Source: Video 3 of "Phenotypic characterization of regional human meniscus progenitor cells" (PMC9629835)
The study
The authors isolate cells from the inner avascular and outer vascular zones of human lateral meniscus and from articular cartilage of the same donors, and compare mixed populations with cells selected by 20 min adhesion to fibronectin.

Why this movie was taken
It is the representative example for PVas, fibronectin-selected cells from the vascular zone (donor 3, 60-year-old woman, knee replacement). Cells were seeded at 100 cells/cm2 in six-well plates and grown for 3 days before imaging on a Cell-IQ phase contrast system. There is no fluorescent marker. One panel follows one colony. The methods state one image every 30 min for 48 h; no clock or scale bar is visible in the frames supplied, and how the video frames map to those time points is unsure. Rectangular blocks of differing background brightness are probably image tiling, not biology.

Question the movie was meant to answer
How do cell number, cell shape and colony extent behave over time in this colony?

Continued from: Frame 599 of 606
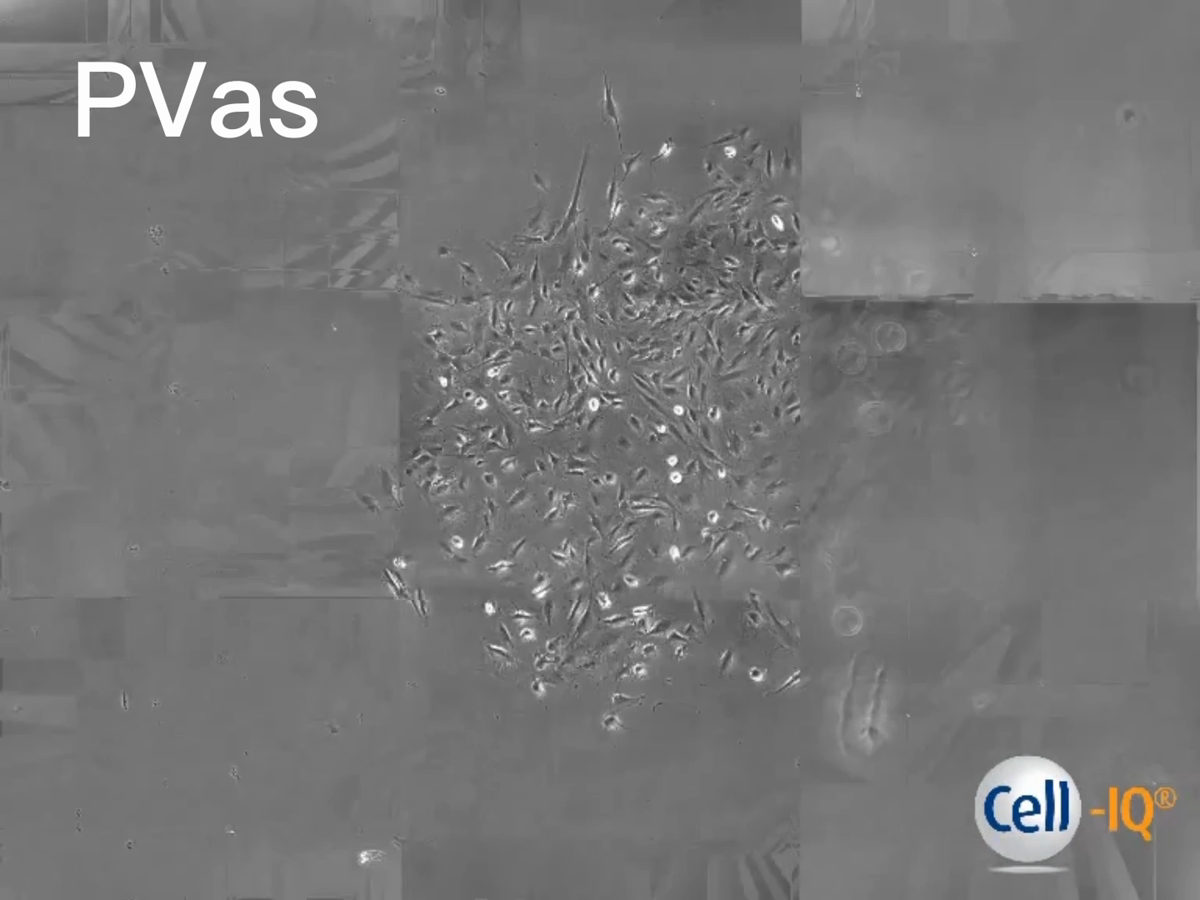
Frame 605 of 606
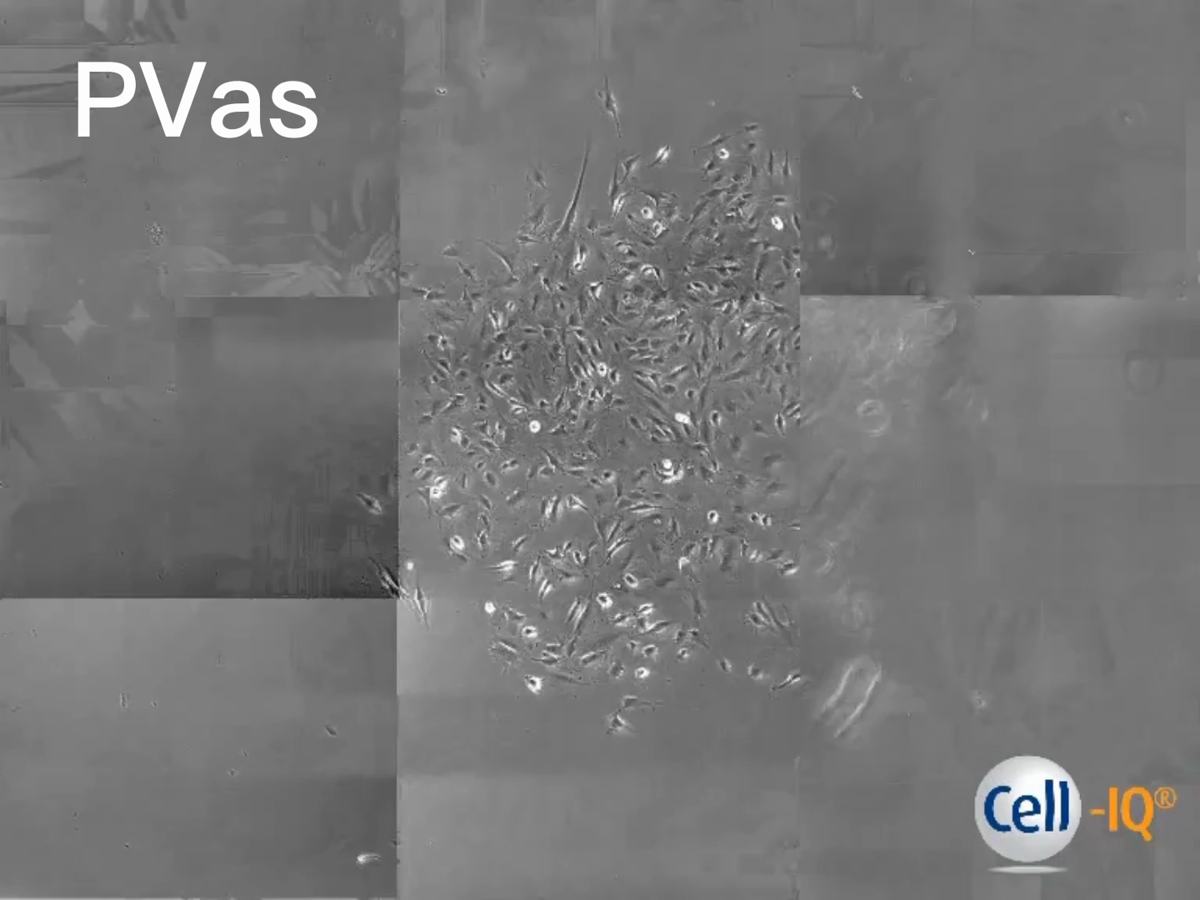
The colony ends the movie still dividing in scattered, overlapping rounds, with almost no change in territory. A cell in the upper centre rounds up, forms a tight doublet and elongates into attached material. Another toward the left-centre goes from round to paired to non-refractile, so some mitoses begin and finish within this short interval. Of the two adjacent round cells in the right-centre, only the lower divides: it becomes lobed, then paired, and its daughters begin to respread around the upper one, which stays compact as it has for well over 150 frames. A third cell nearby becomes a doublet, while the refractile cell near the upper-right seam remains unresolved.

The leading upper scout and the very long spindle behind it stay put, and the lower scout flattens without travelling. Beyond the right-hand seam, two defocused rings disappear, consistent with respreading.

From about 50 cells to probably over 300, the colony has undergone nearly three doublings while its visible footprint grew about fivefold, so density rose only modestly. It remains a gap-containing mixture of spindle and angular cells. Crowding has evidently not stopped proliferation.

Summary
Fibronectin-selected cells from the vascular meniscus build this colony by coupling division to crawling. A cell rounds up, usually for a handful of frames, often becomes a tight doublet and respreads as attached daughters, which then move into gaps or onto free substrate. Times are frame numbers, because the mapping to hours is unsure.

At frame 1, about 50 cells form loose clusters. Up to frame 23 they mostly change shape in place, with a few divisions. By frame 99 round cells are frequent, and a clearing lined by elongated cells opens in the centre; by frame 175 cells have crossed it and number probably exceeds 100. By frame 251 spindles are leaving the upper margin, and by frame 403 scouts lie beyond it, among more than 200 cells; the leading scout has itself divided (frames 365–371). From 559 to 605 division continues at the margins and inside, ending with probably over 300 cells. Adhesion and cortical tension probably drive these shape changes, but neither is measured. The outcome is a larger, somewhat denser colony that is still not confluent.

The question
Partly answered. Cell number clearly rises, from about 50 (frame 1) to probably over 300 (frame 605), nearly three doublings; the counts are estimates because cells overlap. Shape stays mixed: spindle and angular cells persist, with brief rounding at division and only short-lived local alignment (around frame 479, gone by 555). The visible footprint grows about fivefold, nearly as fast as number, so density rises only modestly, by perhaps a fifth to a half (compare frames 1, 403 and 605). The right-hand limit is not answered: cells stop abruptly at a tile seam, with defocused rings beyond, so number and extent are underestimates; the upper tile is also out of focus until about frame 181. Rates per hour and clonality cannot be judged. The paper's companion films of an avascular-zone and a cartilage colony also show number and footprint rising, but with one colony each, no difference between zones can be inferred, nor any difference from unselected cells.

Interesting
1. Neighbours sometimes divide together. Three upper-left marginal cells are round at frame 559 and have respread by 571, although divisions elsewhere look asynchronous. They may be close relatives with inherited cycle timing, or it may be chance. Confidence is low to moderate. Lineage tracking with a FUCCI reporter, compared against randomised positions, would test it.

2. Scouts differ. The leading upper scout divides (365–371) and yields a leader that crawls on and a follower that rounds up and divides (about 477–485); the leader later rounds and respreads without a visible daughter (about 501–539). The lower scout changes shape repeatedly but barely travels. This could mean differences in polarity or adhesion, or local substrate effects. The behaviour is fairly certain, its cause unknown. Tracking single cells on uniform fibronectin, with and without α5β1 blockade, would separate these.

3. Division continues as density rises, with gaps still open and no obvious loss. The share of cells that are compact and round stays at a few per cent from about frame 151 to the end, with no sign of decline, so contact inhibition may not yet be reached. I am fairly sure of continued division, less so of an unchanged rate. EdU and YAP staining against local density, with imaging to confluence, would test it.

4. A round cell is not always a dividing cell. One in the right-centre stays refractile from 429 to 605 without dividing, and one in the lower centre from about 339 to 423 before elongating again. Weak adhesion or decline could explain them. Their persistence is certain, their state unknown; a viability dye with a mitotic marker would tell.

